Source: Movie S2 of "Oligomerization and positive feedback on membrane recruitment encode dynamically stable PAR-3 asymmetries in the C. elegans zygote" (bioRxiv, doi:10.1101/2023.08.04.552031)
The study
The authors combine single-molecule imaging, particle tracking, genetic perturbation and modelling to ask how the polarity scaffold protein PAR-3, which forms oligomers at the cell membrane, comes to be unevenly distributed over the surface of the one-cell embryo and how that distribution is maintained.

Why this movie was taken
It is a FRAP (photobleaching) experiment on an embryo in early maintenance phase (mitosis). Single greyscale panel, near-TIRF illumination, showing PAR-3::GFP at the cell surface; the paper treats bright speckles as PAR-3 oligomers. The entire field of view was bleached for 1.5 s at full laser power just before time 0; imaging otherwise used 50 ms exposures at 30% power. The printed clock runs from -24 to 57 s, about 3 s per frame over 28 frames. PAR-3 is an anterior polarity protein, but the movie's orientation is not stated. Whether this embryo is wild type or par-1 mutant is not stated. No scale bar is described.

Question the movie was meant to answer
What happens to PAR-3::GFP fluorescence at the cell surface, overall and in individual speckles, in the minute after bleaching?

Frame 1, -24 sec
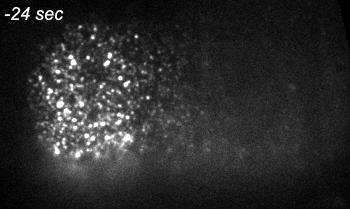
The zygote is holding a polarized membrane: PAR-3::GFP is concentrated over one end of the cell, which I take to be the anterior because PAR-3 is an anterior protein. Dense speckles fill that cap, thin out to faint ones toward mid-embryo, and are nearly absent from the opposite half. The speckles vary widely in brightness, so if each is an oligomer, as the paper treats them, the membrane carries a broad mix of sizes, although close neighbours may blur into one spot and the brightest are clipped.

In other work, PAR-3 self-associates through its N-terminal domain (PMC5583741), and clustering strengthens its hold on the membrane. It acts with PAR-6 and the kinase PKC-3, while posterior PAR-1 phosphorylates PAR-3 and helps exclude it there (PMC5563072). In Drosophila that phosphorylation also inhibits oligomerization, but the matching site seems to be missing in the worm protein (PMC5583741). As the zygote enters mitosis, PLK-1 disperses PAR-3 clusters (PMC7859328), so the cap must persist with little help from flow and against disassembly.

A still frame cannot distinguish long-lived oligomers from a steady state in which subunits constantly leave and are replaced. Bleaching the whole visible surface should help: returning signal would probably come mostly from unbleached cytoplasmic PAR-3. Whether it returns to existing speckles or appears as new ones would then report on exchange.

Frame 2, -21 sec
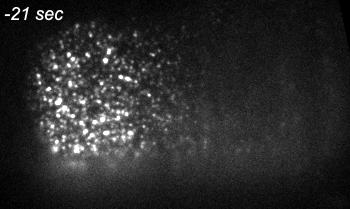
The PAR-3 cap holds its pattern while the surface beneath it moves slightly. Most of the brightest speckles can be matched across these 3 s because they keep their neighbours, including a close pair near one flank of the cap, so the larger oligomers outlast this interval. They shift together across the short axis of the cell, by nearly the same amount near both flanks and slightly farther toward mid-embryo than near the anterior end, with little movement toward either pole. This probably reflects a small movement of the cortex carrying the oligomers, or of the whole embryo, rather than independent diffusion.

Many of the faintest speckles cannot be matched. Small oligomers may be binding and unbinding quickly, but they could also be diffusing or flickering in and out of the thin illuminated layer.

The boundary near mid-embryo has not changed visibly. A speckle that persists could still be replacing its subunits, which is what the coming bleach can test.

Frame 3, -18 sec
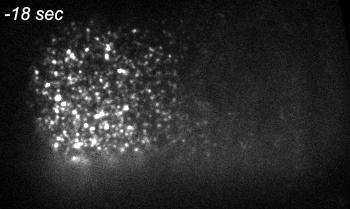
The PAR-3 cap keeps its polarity and its larger oligomers while its surface keeps travelling across the short axis. The bright pair near one flank and the brightest speckle toward the anterior end are still recognizable, so these assemblies have now lasted at least one more 3 s step. Speckles closer to mid-embryo move somewhat farther than those near the anterior end, and a blurred patch at the trailing flank has sharpened into a distinct speckle. The cortex, or the whole embryo, is probably rolling around its long axis and bringing new membrane into the illuminated layer, so some gains and losses at the flanks are not binding or unbinding.

Two other neighbouring pairs have drawn together until their signals touch. Local cortical contraction or independent diffusion could do this, and contact at this resolution does not show that oligomers fused. Faint speckles again turn over too much to match, while the mid-embryo boundary holds roughly in place.

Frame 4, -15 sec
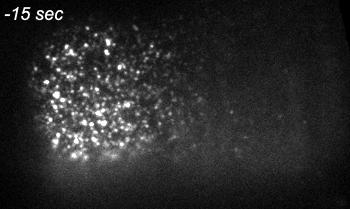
The larger PAR-3 oligomers persist through a further 3 s as the surface continues to slide across the short axis. The brightest speckle and the close pair near the leading flank keep their neighbours, while more speckles sharpen at the trailing flank and several dim near the anterior edge. This fits the suspected slow roll, which moves membrane into and out of the illuminated layer.

The two pairs that had come into contact do not look fused: one now shows a larger and a smaller spot, and the other a bright spot beside a much fainter one. The fainter partner may have lost subunits, moved or left focus. Another pair now touches, so such contacts appear transient.

A few isolated, faint speckles are visible in the posterior half. They may be small PAR-3 assemblies that bind there briefly, as expected if the posterior membrane is accessible but disfavours growth or retention. Single-frame flicker remains possible, and the overall polarity is unchanged.

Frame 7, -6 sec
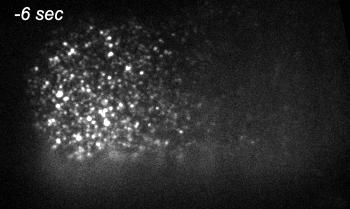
The PAR-3 cap keeps its larger oligomers through another 9 s, so many assemblies have now lasted about 18 s. The brightest speckle, the pair near one flank and several bright speckles in the middle of the cap keep their neighbours. Sliding across the short axis has nearly stopped, which makes a steady roll less likely. Many speckles instead shift slightly toward the posterior, some farther than others, so local cortical movement or oligomer diffusion probably adds to any whole-embryo drift.

Individual oligomers still change. One bright speckle on the mid-embryo side of the cap dims over several seconds while its neighbours stay sharp, perhaps by losing subunits or splitting. One member of the flank pair now resolves into separate spots.

The isolated posterior speckles have gone and a couple of faint ones appear elsewhere, which fits brief binding, though flicker remains possible. The mid-embryo boundary holds; no bleach has occurred yet.

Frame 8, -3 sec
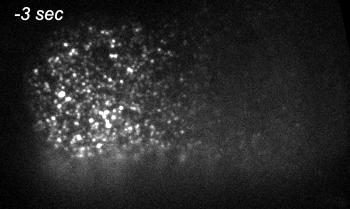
The largest PAR-3 oligomers remain in place in what is probably the last view before the bleach, so the best-tracked ones have now lasted about 21 s. The brightest speckle still sits beside its smaller partner, and the cap again shifts slightly toward mid-embryo.

Smaller-scale arrangements are less stable. A bright speckle near one flank now resolves into two touching spots, and a flank cluster loosens into separate ones. In the middle of the cap, a large speckle extends toward a neighbouring group until their signals join. Splitting and fusion could produce these changes, but so could oligomers moving around near the resolution limit.

One isolated bright speckle toward mid-embryo nearly vanishes within 3 s, with only a faint spot near its expected position, while its neighbours stay sharp. It may have disassembled or detached, although moving out of focus is possible.

Polarity is unchanged, but the cap is not quite a steady baseline: its signal above the posterior has fallen by about 15% since -24 s, mostly by -9 s, while the posterior has stayed level. PAR-3 clusters disperse as the zygote enters mitosis (PMC7859328), so early oligomer loss could contribute, as could bleaching by imaging light or rolling of bright membrane out of the illuminated layer.

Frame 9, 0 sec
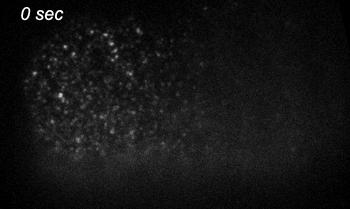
The bleach has destroyed most of the GFP signal, but PAR-3 itself is presumably still on the membrane. The cap's signal above the posterior drops by about 80%, yet the brightest speckle keeps its place beside its smaller partner. Several others, including one at the anterior edge and some along the flank, remain near their earlier positions. These are probably the same oligomers, now carrying mostly dark GFP, so this loss of fluorescence is not disassembly.

The leftover speckles are still concentrated in the anterior cap and set the level above which recovery must be judged. Incomplete bleaching is the simplest explanation, though subunits exchanged during or just after the 1.5 s pulse could contribute. The loss is uneven, with the crowded middle of the cap fading more than one flank, perhaps because illumination differed. The diffuse haze also dims, by about 40% over the posterior, so some cytoplasmic PAR-3 near the surface is probably bleached too, limiting how fully the signal can return.

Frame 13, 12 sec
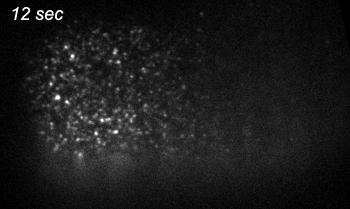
The anterior membrane is regaining fluorescent PAR-3 within 12 s, probably because subunits from unbleached cytoplasm deeper in the cell are binding there. Many speckles reappear across the cap, including its interior, rather than as a front moving in from the edges, so lateral spread from unseen membrane is unlikely to be the main source. The posterior half stays nearly empty, so the returning signal follows the existing polarity.

Individual oligomers also brighten in place. The brightest speckle strengthens while its smaller partner moves away from it, and two speckles deeper in the cap go from dim at 3 s to bright by 6–9 s. This suggests that persistent oligomers take up fresh subunits while losing bleached ones, although net growth, focus or GFP recovering from a reversible dark state could contribute.

Turnover is not uniform gain: the speckle at the anterior edge fades. One of the brightening speckles stretches into a streak at 9 s, then resolves into separate spots, so it may be several mobile oligomers.

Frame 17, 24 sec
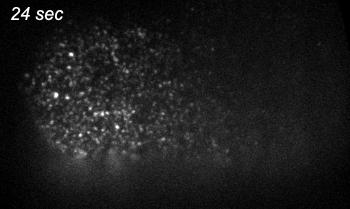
The PAR-3 cap keeps its restored pattern while its oligomers keep remodelling. The brightest speckle and its smaller partner persist through all 12 s with no clear further gain, so their rapid rise after the bleach has levelled off. If subunit exchange drove that rise, fresh binding and loss may now be closer to balance, with photobleaching from imaging also offsetting gain. Faint speckles still fill the cap between the large ones and thin out toward mid-embryo, while the posterior stays nearly empty, so replacement continues to respect polarity.

Individual assemblies diverge. A bright mid-cap speckle smears at 15 s, then gives way to two dimmer neighbours by 18 s, probably by splitting or by separation of unresolved oligomers. A nearby pair gains a third member by 18 s. Another bright group nearer one flank fades into a chain of weak spots, as if losing subunits. Several mid-cap speckles look brightest at 18–21 s and dimmer by 24 s; such shared dimming may be focus rather than disassembly.

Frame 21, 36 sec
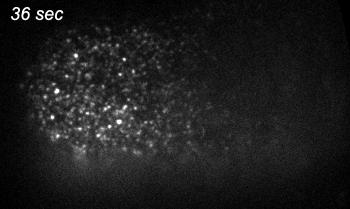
The PAR-3 cap keeps its pattern and still gains signal slowly, rising by about 15% above the posterior until 30-33 s and then flattening. This fits slow further uptake of fresh subunits after the fast phase, although focus could contribute.

The larger oligomers persist while smaller ones change. The brightest speckle lasts all 12 s, but its smaller partner fades by 33-36 s, perhaps by losing subunits. A bright speckle deep in the cap, one of the two that brightened within 6 s of the bleach, can be followed without a gap and is brighter at 36 s than at 24 s, as if it still takes up fresh PAR-3. Another group near the anterior end goes from dim and elongated to compact and bright by 36 s; it could be growing, or several small oligomers could be drawing together, and sharper focus may add to this. Meanwhile the mid-cap trio loosens to a pair, which then dims.

Motion also differs by region: speckles along one side drift toward mid-embryo, while those in the middle mostly cross the short axis. Local cortical movement probably carries them, since simple sliding of the embryo would move them together. The posterior stays nearly empty, so assembly remains confined to the anterior.

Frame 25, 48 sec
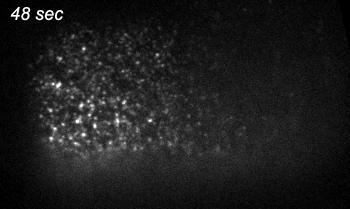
The PAR-3 cap shows no further overall recovery, but its oligomers keep changing individually, consistent with a membrane pool near balance between binding, loss and imaging bleaching. The bright deep-cap speckle followed since the bleach holds through 39 s, then dims by about a third and looks like a streak at 48 s, while still keeping its place. It could be shedding subunits, but small neighbours crowding against it or a loss of focus would look the same. A faint speckle on the mid-embryo side brightens by 48 s, perhaps by capturing cytoplasmic PAR-3, although focus could contribute.

The brightest speckle of the cap, near the anterior end, persists throughout but elongates from 42 s, probably because two oligomers lie close together.

The surface moves toward one flank, fastest between 42 and 45 s, and speckles near the anterior end travel farther than those on the trailing side nearer mid-embryo. Until 42 s, speckles along the leading flank also drift toward mid-embryo, while those on the trailing side do so much less. This uneven motion favours rotation or local cortical deformation over simple embryo drift. Faint speckles extend slightly farther along one flank toward the posterior, but the anterior bias remains strong.

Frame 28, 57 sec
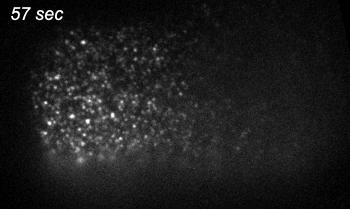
The PAR-3 cap ends the movie near a balanced state, at about 60% of its pre-bleach signal above the posterior, with no clear further recovery and the posterior still nearly empty, while its large oligomers outlast many smaller ones. Several bright mid-cap speckles and one toward the flank persist through all 9 s. The brightest speckle, near the anterior end, can still be placed but weakens into a small cluster, probably by separating into neighbours or losing subunits.

The deep-cap streak becomes compact and brighter again by 54 s, so crowding or focus explains its dimming better than lasting loss. That speckle has now kept its signal for nearly a minute after regaining it. The mid-embryo speckle that had brightened fades by 54 s, which argues against lasting growth there.

Speckles across the cap move together toward one flank, so embryo movement or rolling contributes, though those on the trailing side also shift toward the anterior pole more than those along the leading side, which suggests rotation or cortical deformation too.

Early recovery within existing oligomers, then a stable cap, suggests continual exchange with cytoplasmic PAR-3.

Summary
PAR-3 oligomers maintain an anterior cap while at least some of their subunits probably turn over. From -24 to -3 s the largest speckles keep their neighbours, many faint ones cannot be followed, and the presumed posterior is nearly empty; the cap's signal above the posterior falls by about 15%. The bleach removes about 80% of that signal and leaves dim speckles, still in the cap, so the oligomers probably stay but carry mostly dark GFP. By 12 s many speckles have reappeared across the cap, including its interior, and some have brightened in place, as expected if unbleached cytoplasmic PAR-3 binds there. Recovery then slows and flattens from about 30 s. The brightest speckle can be followed from -24 to 57 s, loosening into a small cluster at the end, while others fade, split or touch neighbours. Fresh PAR-3 therefore joins the existing pattern. In other work, clustering strengthens membrane binding and PAR-1 excludes PAR-3 posteriorly; this movie tests neither.

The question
Overall, the cap's PAR-3::GFP signal above the posterior drops sharply at 0 s and recovers with a half-time of roughly 8 s, from about 20% to about 60% of its level just before the bleach. Individual speckles also recover: the brightest survives at 0 s, gains about half again by 9-12 s and holds; a second, deeper one nearly doubles between 3 and 6 s and is followed to 57 s. This favours subunit exchange within persistent oligomers. However, bleaching was incomplete, the brightest speckles are clipped, and new binding, net growth, focus, dark-state recovery or unresolved neighbours could contribute. In other work, single PAR-3 molecules stay bound for about 1 s on average while bulk turnover in two-cell embryos takes over 100 s, perhaps because fast and slow pools coexist (PMC10238861). A rapid but partial recovery would fit such a mixture but does not prove it.

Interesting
1. The brightest speckles at 57 s are fewer and dimmer than at -24 s. Large oligomers may contain a slowly exchanging fraction, or the bleach may have depleted cytoplasmic GFP. Mitotic disassembly is a third cause: PLK-1 disperses PAR-3 clusters (PMC7859328), and in the study's unbleached par-1/+ embryo the speckle signal falls about 40% in the first minute of maintenance phase, though imaging bleaching may add to that. I am confident of the deficit, not the cause. A smaller bleach, compared with unbleached cap in the same embryo, would separate these.

2. A few isolated speckles appear in the posterior half, for example at -15 s, and are gone by -6 s. PAR-3 may bind there briefly without growing. Confidence is low, since flicker is possible. Faster single-molecule imaging could compare binding rates and lifetimes at both ends, with and without PAR-1.

3. The surface slides across the short axis by similar amounts before the bleach but less evenly after 24 s, and pairs touch and separate. Rolling plus cortical deformation may carry oligomers, making contact without stable fusion. I am moderately sure motion is uneven, less sure why. Imaging PAR-3 with a cortical myosin marker, with and without reduced contractility, would test this.

